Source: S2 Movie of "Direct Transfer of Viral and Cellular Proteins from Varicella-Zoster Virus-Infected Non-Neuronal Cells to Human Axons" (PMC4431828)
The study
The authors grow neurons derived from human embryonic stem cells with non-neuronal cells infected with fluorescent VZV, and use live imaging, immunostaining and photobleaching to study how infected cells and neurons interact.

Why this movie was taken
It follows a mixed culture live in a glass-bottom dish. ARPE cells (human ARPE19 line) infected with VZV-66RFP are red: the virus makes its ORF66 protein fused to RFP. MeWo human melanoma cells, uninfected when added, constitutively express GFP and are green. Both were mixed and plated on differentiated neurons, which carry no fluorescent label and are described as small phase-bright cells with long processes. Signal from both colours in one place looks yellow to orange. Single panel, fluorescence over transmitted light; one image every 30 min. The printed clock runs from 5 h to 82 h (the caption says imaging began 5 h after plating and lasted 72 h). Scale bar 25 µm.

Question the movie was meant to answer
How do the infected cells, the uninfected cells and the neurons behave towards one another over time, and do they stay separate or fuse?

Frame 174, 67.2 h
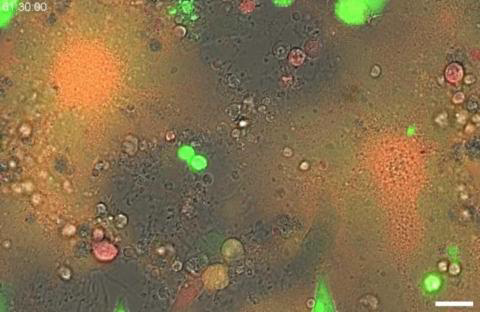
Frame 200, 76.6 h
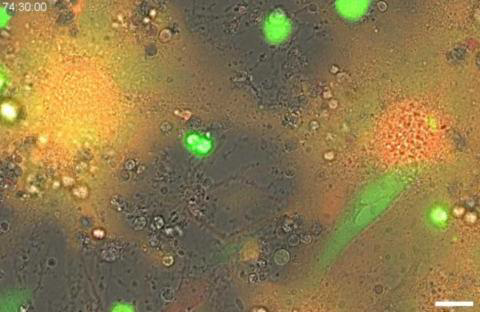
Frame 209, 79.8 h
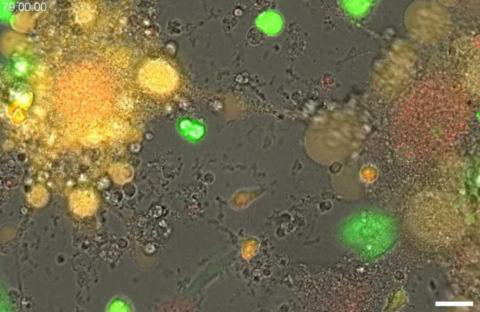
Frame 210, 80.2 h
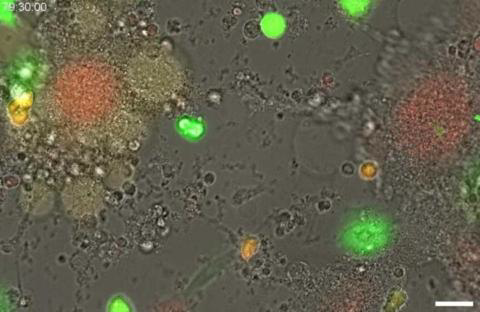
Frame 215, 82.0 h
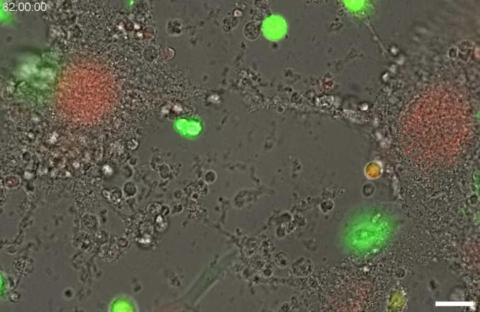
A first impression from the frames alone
The syncytium contracts as one unit, then its halves lyse about 30 min apart, right before left, sparing GFP-only MeWo cells. Seen: little change through 75 h, patchy cytoplasm at 76 h, concave retracted masses joined by a cord by 77-78.5 h. The right mass empties by 79 h and the left by 79.5 h. GFP-only MeWo cells touching or near them stay bright. Small separate double-labelled cells lyse at 79.5-81.5 h, although one survives. Blebs enlarge while losing label, which fits water entry. Inference: a shared trigger such as calcium overload, ATP loss or a membrane breach may cross the bridge. The near-synchronous loss of separate double-labelled cells instead suggests a common infection age, or sensitivity to something released.

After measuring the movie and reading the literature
Virus-fused giant cell retracts, then bursts in halves
About 75 hours after infected cells were plated, one giant cell made by virus-driven fusion pulled back at its edges, right half before left, and then both halves ballooned and lost their contents within about an hour, while most but not all of the unfused green cells in view kept theirs.

This is one syncytium in one field, and its cause of death cannot be tested here: there is no permeability dye, calcium or ATP reporter, inhibitor, unilluminated dish or second syncytium, and the other movie ends at 5.3 h.

What is seen is clear. A double-labelled syncytium has two bright masses joined by a strip of cytoplasm. The facing edge of the right mass draws back from about 75-75.5 h, on 4 of 4 rows measured. The left follows 1-2 h later, clearly on only 1 of 4 rows, although labelled area falls on both sides at all 4 thresholds. The strip becomes a thin cord. The right mass then balloons into blebs and is down to a third of its red by 79 h. The left is at 76% of its peak then and 23% at 79.5 h. So right precedes left by about one frame, with overlap. "Contracts as one unit" is wrong, and part of the change at 76-77 h is focus or height.

The loss is leakage, not bleaching, since several GFP-only cells hold steady in the same light. Nearly all GFP leaves the nuclear clusters, while about a third of the ORF66-RFP stays, as if cytosol escapes and bound nuclear protein remains (inference).

Counting weakened the first reader's claim of selectivity. Of 8 GFP-only objects, 5 keep their label, 1 keeps most and 2 end faint; of the 3 touching a mass, only 1 stays bright. Of 5 separate double-labelled bodies, 3 empty at 79.5-81.5 h and 2 do not by 82 h. These counts do not separate the two classes.

Could a signal have crossed the cord? The movie cannot say: diffusion takes minutes and frames are 30 min apart. Separate bodies dying in the same window suit a common late stage of infection. Tension may help to tear membranes. A released factor or light damage is not excluded.

The paper says that all the cells die by 3-4 days and does not describe how. The figures opened show a scheme, axons and fixed cultures. The nearest paper opened describes spike-driven syncytia that grow, bubble and rupture with release of cytosol; single pyroptotic cells drop GFP in a similar way. A published VZV live series stops at 40 h.

Verdict: a genuine film of lytic syncytium death, an expected fate. What is left as new is its staging in VZV, from one example.

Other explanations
1. Signal or breach crossing the cord (about 15% as the main timer). For: right retracts first and lyses first; masses joined until 208. Against: 3 of 5 separate bodies lyse in the same window without the cord. A diffusible signal could cross in minutes, which 30 min frames cannot order. Drainage of the left through the cord alone is unlikely: the left makes its own blebs and the cord is empty and broken at 209 (inference).
2. Something released by the first lysis harms neighbours (15%). For: satellites follow, and green on the left mass and in the top-left corner fades afterwards. Against: 5 of 8 GFP-only objects, one touching the right mass, keep label.
3. Mechanical tearing by retraction tension (20-25% as a contributor). For: concave edges, thinning cord, then rupture. Against: masses hold label for 1-3 h after retraction.
4. Light damage or other culture stress over 72 h (10-20% as a contributor; not excluded). For: long imaging, no dark control, some GFP-only objects fade. Against: most GFP-only objects in the same light do not.
5. Focus, scaling or bleaching (under 3% for the lysis; a minor part of frames 203-205; possible for the fading green patch on the left).

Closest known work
Nearest: PMC8384103 (opened): SARS-CoV-2 spike/ACE2 syncytia grow steadily, form multiple membrane bubbles and rupture with LDH release and ATP fall; caspase-9/GSDME-dependent. Same: grow, bubble, rupture, release cytosol. Differs: other fusogen, no virus replication, no neurons, mechanism tested. Left as new: timing in VZV, retraction 3-4 h before lysis, and right-before-left order in one pair.
PMC5682879 (passages read): single macrophages in pyroptosis swell and abruptly lose GFP and tdTomato. Same leak signature; different cells and trigger.
PMC7717522 (passages read): live VZV syncytia in MeWo cells at 24-40 h; fusion and expansion, before this stage.
PMC10940750 (passages read): fusogenic-glycoprotein syncytia die within days; mechanism called unclear.
PMC4038623 (passages read): VZV gH and fusion; no syncytium death in the passages returned.
PMC7375649 and PMC3499816 (abstracts only): VZV inhibits a host death pathway; VZV-induced apoptosis in non-neuronal cells.

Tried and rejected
Bleaching, rescaling and spliced frames as the cause: rejected. Focus alone for the 76 h change: rejected, because right edges move and stay moved, though a focus or height part is present. Contraction as one synchronous unit: rejected, with the caveat that left movement is clear on only 1 of 4 rows. Selective sparing of all GFP-only cells: rejected after counting. Emptying of the left only through the cord: judged unlikely. S1 as repeat or control: unsuitable. First ROI on the round orange body was off target and was remeasured.

